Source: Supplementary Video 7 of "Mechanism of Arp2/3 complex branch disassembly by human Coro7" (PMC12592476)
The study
The authors examine how Coro7, a coronin-family protein with two β-propeller domains (β1, β2) and a C-terminal CA region, acts on Arp2/3 complex and branched actin in vitro, and what it does in the secretory pathway of human cells.

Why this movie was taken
Live RPE-1 cells stably express GFP-GPI (green), a reporter held in the ER by a hook (RUSH system) and released together in all cells by biotin, added at t = 0. Five panels, left to right: parental cells (WT); Coro7 knockout (KO); KO electroporated with purified full-length Coro7 (labelled Coro7); KO with β1β2; KO with a truncated protein labelled β1CA in the frames but β2CA in the paper, probably a labelling slip. The added proteins carry a Flag-iRFP tag, not shown here. Widefield epifluorescence, ×63 objective, images every 2 min; printed clock 0 to 60 min. Scale bar 20 µm.

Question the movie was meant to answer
How does the distribution of GFP-GPI change over time after release, and does this differ between the five conditions?

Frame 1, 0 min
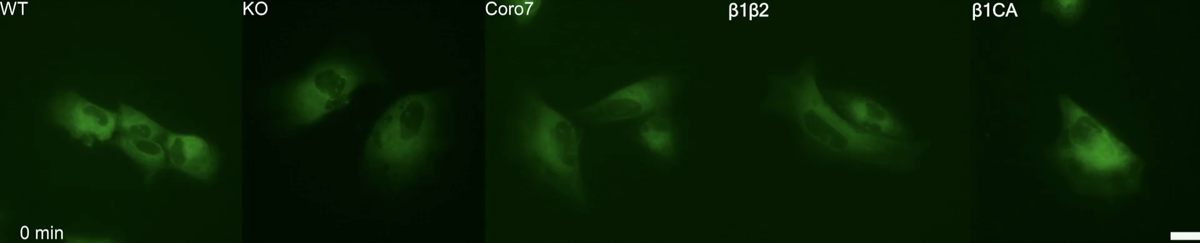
GFP-GPI is still mostly held in the ER in all five conditions, the synchronised starting point for one round of secretion. In RUSH, a streptavidin hook in the ER grips the reporter's streptavidin-binding peptide; biotin competes it off, so the GPI-anchored cargo can leave through COPII exit sites, gather in the Golgi beside the nucleus, then travel in carriers to the plasma membrane. Coro7 is known from other work to associate with the Golgi, where branched actin made by Arp2/3 complex helps shape membranes and carriers. The movie therefore asks whether losing Coro7 alters the timing of Golgi filling and emptying, and which of its parts restores it in knockout cells.

At biotin addition, the reporter spreads through the cytoplasm around dark nuclei and thins toward the cell edges, as expected for an ER network that is thickest near the nucleus and blurred by widefield imaging. No cell shows a sharply condensed Golgi ribbon or a bright surface outline. The β1CA cell has a broad, brighter mass on one side of its nucleus, and a few WT and β1β2 cells have brighter juxtanuclear patches; these are probably dense ER in thick cytoplasm, though some cargo leaking early into the Golgi cannot be excluded. Expression differs between cells, so redistribution within each cell will be more telling than brightness between panels.

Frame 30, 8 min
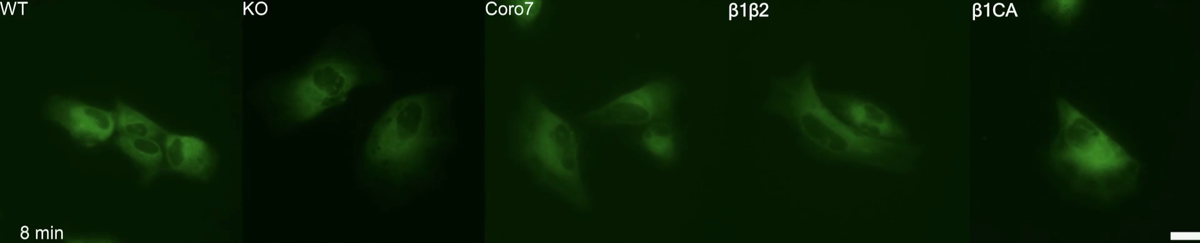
GFP-GPI is still mostly in the ER in all five conditions 8 min after biotin. The reporter remains spread through the cytoplasm around dark nuclei, and no cell has gathered it into a compact Golgi ribbon or a bright surface outline. The β1CA cell still shows a faint rim around its nucleus, as expected if cargo remains in the nuclear envelope, which is continuous with the ER. Its broad juxtanuclear mass has neither sharpened nor clearly drained the surrounding cytoplasm, which favours dense ER in thick cytoplasm over early Golgi filling.

This lag is probably the time needed for biotin to enter, cargo to leave the hook and enough of it to pass through COPII exit sites; in other RUSH experiments, Golgi filling commonly becomes obvious over about 10 to 20 min. Small early carriers could be lost in the widefield haze. No effect of Coro7 loss or add-back can be read yet.

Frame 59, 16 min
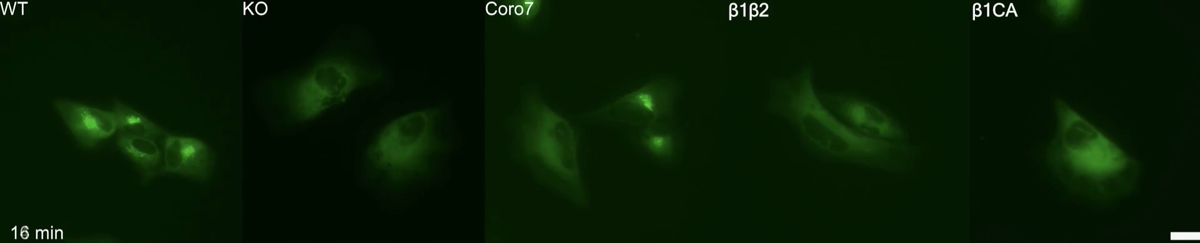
GFP-GPI has now begun to move from the ER to the Golgi, but only in WT cells and in some knockout cells given full-length Coro7. One Coro7 cell and one WT cell lead together: their cargo starts condensing beside the nucleus between 12 and 14 min and is compact by 16 min. The cytoplasm around the Coro7 cell's Golgi dims, as expected if ER cargo is draining into it. Its neighbour and two more WT cells fill bright juxtanuclear patches between 14 and 16 min, and the fourth WT cell is just starting. Full-length Coro7 can therefore match WT timing, but does not clearly beat it.

The KO, β1β2 and β1CA cells still hold cargo in a diffuse ER pattern, with the nuclear envelope rim still visible in KO and no compact Golgi. The lag therefore arises at or before Golgi arrival, perhaps at ER exit or during carrier transport, though slower hook release is not excluded. One full-length Coro7 cell also remains diffuse, so timing varies within a condition; how much protein each cell took up cannot be checked here. With so few cells, the difference is only suggestive.

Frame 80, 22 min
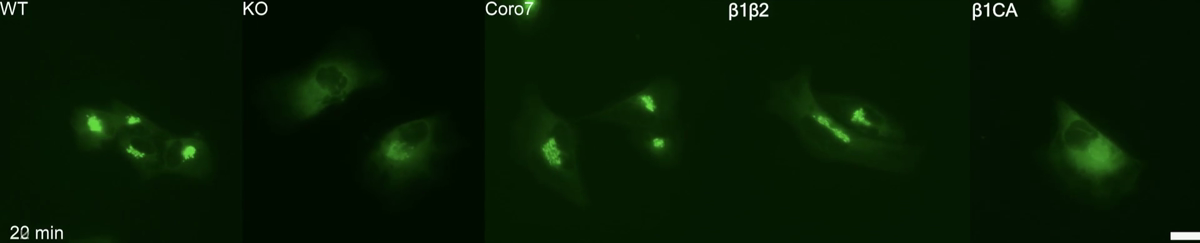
GFP-GPI is now concentrated in the Golgi in WT, full-length Coro7 and β1β2 cells, while KO and β1CA cells lag. In WT, the juxtanuclear Golgi elements sharpen and brighten until about 20 min as the cytoplasm and nuclear envelope rim dim, then level off. Arrival from the emptying ER may now be balanced by loss from the Golgi, although the brightest Golgi also come close to the top of the display range. The third Coro7 cell starts filling its Golgi at about 16 to 17 min and is half full at about 18 min, almost together with the two β1β2 cells at about 19 min, which gather cargo into compact or ribbon-like Golgi.

One KO cell starts a juxtanuclear patch only at 20 to 22 min, and the other keeps its ER pattern. Losing Coro7 therefore seems to slow cargo arrival without blocking it. In the β1CA cell, a smooth, rounded brighter core now emerges beside the nucleus within the diffuse mass, so its Golgi is probably just beginning to fill. If these few cells are representative, the paired β-propellers can support this step at least partly without CA; other work shows that both propellers carry motifs that bind the small GTPase Cdc42 and support Golgi shape (PMC4855144). No surface delivery is evident yet.

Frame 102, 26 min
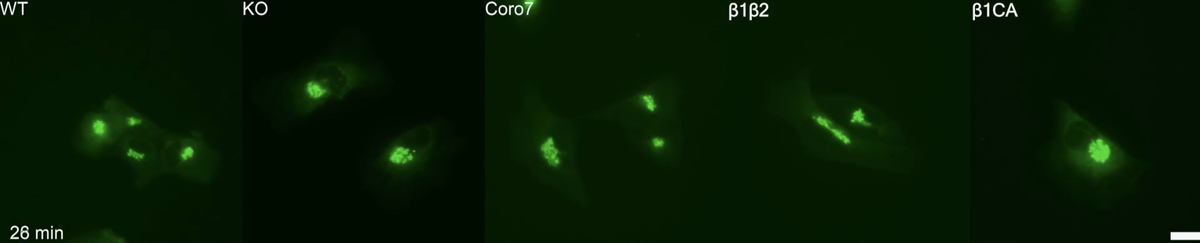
The knockout and β1CA cells now fill their Golgi, so losing Coro7 delays cargo arrival here by several minutes rather than blocking it. The first KO cell already has a compact cluster of Golgi elements, about half filled, as the clock reaches 22 min, and goes on brightening to 26 min. The second, still diffuse at 22 min, gathers its cargo beside the nucleus by 24 min and is nearly full by 26 min, while its cytoplasm and nuclear envelope rim dim as the ER drains. The β1CA cell half-fills at about 23 min, between the two KO cells, so the truncated protein gives no clear rescue of timing in this one cell. The delay against WT is about 6 to 9 min, but the first KO cell trails the β1β2 cells by only about 3 min, no more than the spread between the two KO cells.

Once filling starts, it takes about 4 to 6 min in KO, as in the full-length and β1β2 cells, and about 2 to 4 min in WT and β1CA. Coro7 loss may therefore postpone the start of ER-to-Golgi traffic more than it slows the flow, though 2-min sampling and near-saturated Golgi make these rates rough.

In WT, the Golgi dims slightly while a faint signal extends across the cell bodies, probably the first cargo leaving for the plasma membrane. Bleaching could contribute to the Golgi dimming, but not to this spread.

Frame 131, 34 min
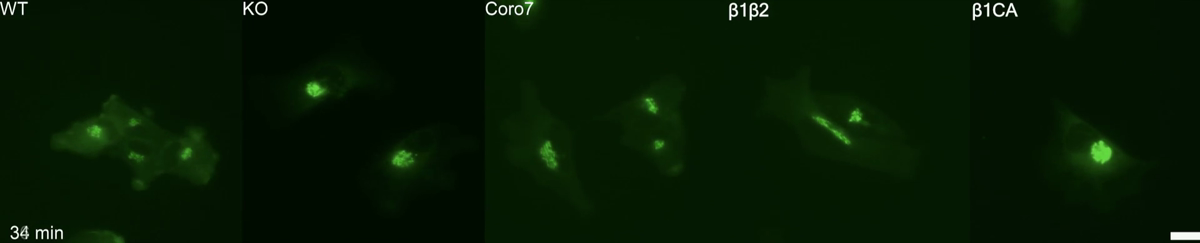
GFP-GPI is now reaching the plasma membrane in WT cells, and most other cells are only beginning the same step. In WT, the signal spreads from about 28 to 34 min until it fills each cell out to its thin, irregular margins while the Golgi fades, as expected when carriers leave the trans-Golgi and fuse with the surface. This supports reading the earlier faint spread as export. The two early Coro7 cells follow from about 30 min, with dimming Golgi and a bright patch at one tip. The third Coro7 cell starts at about 34 min, and the β1β2 cells show barely any gain at their margins even though their Golgi have begun to dim.

The KO cells still hold most cargo in compact Golgi clusters, while their nuclear envelope rim and perinuclear haze keep fading as the last ER cargo leaves. Yet the first KO cell has begun to export: its Golgi has lost about a fifth of its signal, much as in the β1β2 cells, and faint patches appear at its tips by 34 min. It filled after the β1β2 cells, so it may be making up its lag at the Golgi. The second KO cell and the β1CA cell keep a bright Golgi without a clear outline, as expected from their later filling. Nothing here points to a separate role for Coro7 in Golgi exit.

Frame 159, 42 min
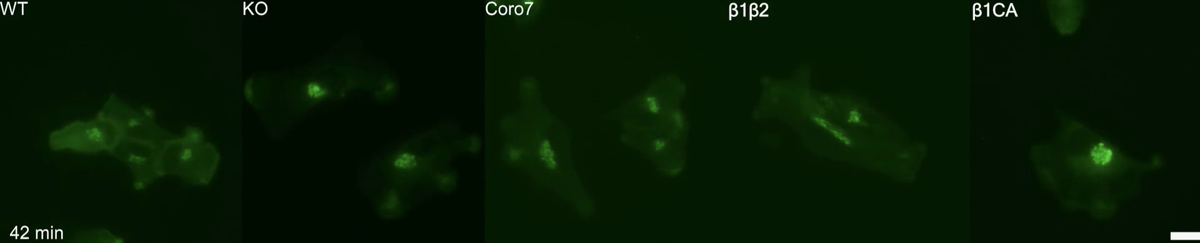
GFP-GPI is now reaching the surface of all the KO and β1CA cells as well, so Golgi-to-plasma-membrane transport proceeds without full-length Coro7. The first KO cell leads from about 35 min and the second follows from about 37 min: the Golgi fades while the margins emerge, with bright patches at tips and edges from 38 to 42 min. These could be ruffles or folded membrane, or sites of favoured carrier fusion. The β1CA cell follows: its Golgi dims, its broad lamella and tip patches appear from about 38 min and an edge patch brightens at 40 to 42 min. Separate Golgi elements become visible as it dims, probably because less cargo saturates the image rather than because the organelle fragments.

WT, Coro7 and β1β2 cells continue exporting; WT contacts now show as lines where neighbouring membranes meet. In both WT and KO, roughly 12 to 15 min separate Golgi filling from the start of surface spread, against about 16 min in the Coro7 and β1β2 cells. The first KO cell's Golgi is half emptied at about 42 min, together with the β1β2 cells and only 2 min after two of the Coro7 cells. The KO lag behind WT is therefore probably inherited from the late start, and the KO cells have made up most or all of their lag behind β1β2. Slower Golgi exit without Coro7 is not supported in these few cells.

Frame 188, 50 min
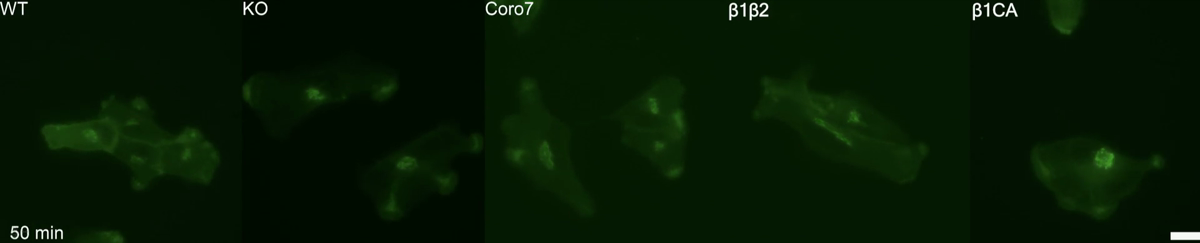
GFP-GPI keeps moving from the Golgi to the plasma membrane in all five conditions, now as a steady decline rather than a new step. WT cells are furthest along: their Golgi is little brighter than the surface, and the lines where neighbours meet stand out. Coro7 and β1β2 cells show clearer outlines as their Golgi dims. KO cells also drain while their edge patches persist or brighten, and in one of them a patch extends inward as a straight bright streak, probably a membrane fold, though carriers following a track could look similar. The β1CA cell still has the brightest Golgi, and only now reaches half of its peak. Late filling alone does not explain this, because it filled between the two KO cells, whose Golgi emptied halfway at about 42 and 45 min. A larger cargo load or slower Golgi exit in this cell is possible. Bleaching may add to the Golgi dimming, but it cannot produce the surface gain.

The β1CA Golgi fades gradually as a compact, lobed cluster without scattering, which supports cargo loss rather than fragmentation. Meanwhile, this cell pulls in a thin margin near its nucleus, mostly by 46 min, and a band brightens along an adjoining edge. That pairing makes folded or ruffled membrane the likelier source of the band, though local carrier fusion remains possible.

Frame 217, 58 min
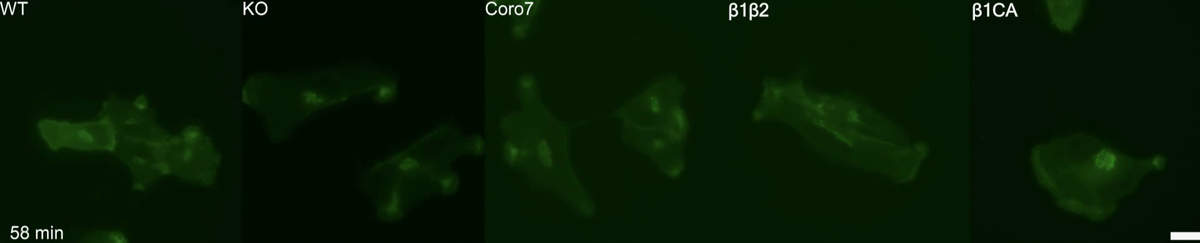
The secretory wave is now in its tail: GFP-GPI continues to leave the Golgi and settle on the plasma membrane in all five conditions, with no new step. In WT, the Golgi barely stands out from the surface signal. The KO Golgi fades to faint juxtanuclear strands and patches, so these cells have nearly caught up, consistent with a delayed start followed by fairly normal export. The Coro7 and β1β2 cells look similar, and a thin process between the two Coro7 cells shows more clearly, probably as cargo spreads into its membrane.

The β1CA cell still retains the most Golgi cargo. Its Golgi dims slowly but stays compact, again arguing against fragmentation. Its edge band lengthens along the broad margin, as ruffling membrane would do. The remaining Golgi signal may be late cargo, or surface GFP-GPI recycled through the Golgi, as known in other cells; bleaching may also exaggerate the decline.

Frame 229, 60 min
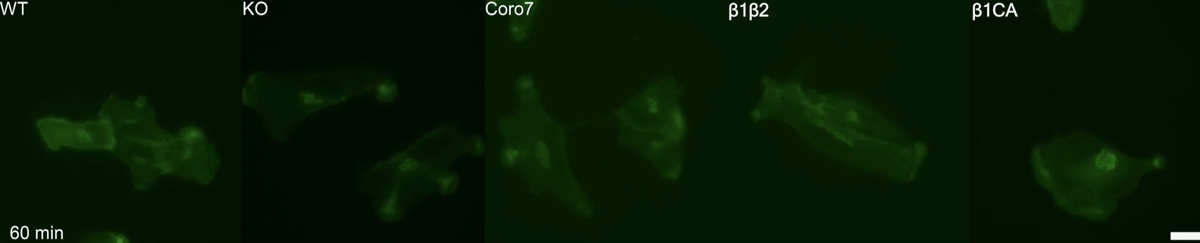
The surface distribution of GFP-GPI has levelled off, but the Golgi is still slowly emptying, so all five conditions end the hour with cargo spread over the plasma membrane and a shrinking remnant in the Golgi. The Golgi signal falls by roughly a tenth over these last 2 min in most cells, so export, perhaps with some bleaching, continues while the edge signal hardly changes. In WT, the surface outline and contact lines stay bright beside a faint Golgi, and one cell's free margin becomes slightly more uneven and brighter, probably a small membrane ruffle. The β1CA cell keeps the most distinct Golgi, still compact, and its edge band persists. The main export wave is over; what remains may be late cargo partly offset by recycling.

Across the movie, the conditions differ mainly in when the Golgi fills, not in whether cargo reaches the surface. The Golgi is half filled at about 15 to 17 min in WT, 14 to 18 min with full-length Coro7, 19 min with β1β2, and 22 to 25 min in KO and β1CA. At the surface, WT stays ahead, but KO and β1β2 cells become hard to separate, and KO Golgi empty about as long after filling as WT Golgi do. That fits Coro7 promoting an early step, at or before Golgi arrival, with the two β-propellers together giving at least partial rescue. With one to four cells per condition, the ranking remains tentative, and the frames cannot show whether branched actin is involved.

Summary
The RUSH system lets cells send one synchronised wave of GFP-GPI through the secretory pathway: biotin frees the cargo from its ER hook, and it moves to the Golgi and then the plasma membrane. At 0 to 8 min, cells in all conditions held cargo in the ER, with no compact Golgi. The Golgi was half filled at about 15 to 17 min in the four WT cells, 14 to 16 min in two full-length Coro7 cells, 18 to 19 min in the third Coro7 cell and both β1β2 cells, and 22 to 25 min in the KO and β1CA cells, as cytoplasm and nuclear envelope rim dimmed. Cargo then spread over the surface from about 28 min in WT, 30 to 34 min in Coro7, 35 to 37 min in β1β2 and KO alike, and 38 to 39 min in β1CA. By 50 to 60 min, Golgi signal had fallen and cell margins stood out everywhere, with most Golgi cargo left in the β1CA cell. Bleaching probably contributed to the late dimming.

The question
GFP-GPI moves from a diffuse ER pattern to the Golgi and then the plasma membrane in every condition; mainly the timing differs. WT and most full-length Coro7 cells fill their Golgi first, β1β2 cells follow, and KO and β1CA cells lag WT by 6 to 9 min (16, 22 and 26 min frames). This order is kept only in part at the surface: WT leads, but KO and β1β2 spread cargo at about the same time (34 and 42 min frames), and β1CA is last. Cells largely converge by 60 min. The movie answers the redistribution clearly, but the difference between conditions only partly: each has one to four cells, the first KO cell trails β1β2 by only about 3 min, protein uptake is not shown, and delayed hook release, ER exit and carrier transport cannot be separated.

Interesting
1. KO cells fill the Golgi late, but filling then takes about 4 to 6 min, as in the full-length and β1β2 cells. Coro7 may help start cargo arrival rather than set its rate. In HeLa cells, blocking Arp2/3 lowered the arrival of another RUSH cargo at the Golgi without changing nascent carriers (PMC8750537), so a late step of ER-to-Golgi transport is one candidate. Confidence is low to moderate, because sampling is every 2 min and slower hook release is possible. Faster imaging with COPII and cis-Golgi markers, in many cells, would test this.

2. Earlier work places Coro7 at the trans-Golgi, promoting outward traffic (PMC4855144; PMC4818519), yet these KO Golgi go from half filled to half emptied in about 20 min, against 16 to 22 min in WT and 20 to 26 min in Coro7 and β1β2 cells. Golgi exit of GFP-GPI may need Coro7 less than arrival does. Confidence is low, from two KO cells and near-saturated Golgi; counting carriers leaving the Golgi would test it.

3. Bright patches form at cell tips and edges during export, in WT, KO and add-back cells alike (50 and 60 min). They could be ruffled membrane or favoured sites of carrier fusion, in either case not needing Coro7. TIRF imaging of fusion with a uniform membrane dye would separate them.

4. The β1CA cell keeps a compact, lobed Golgi with the most cargo at 60 min. It filled between the two KO cells but half-emptied 5 to 9 min after them, so late filling alone does not explain this. High cargo load, image saturation, recycling or a specific exit defect could. Confidence is low, from one cell. Matching cells by expression and tracking surface-labelled cargo would help.

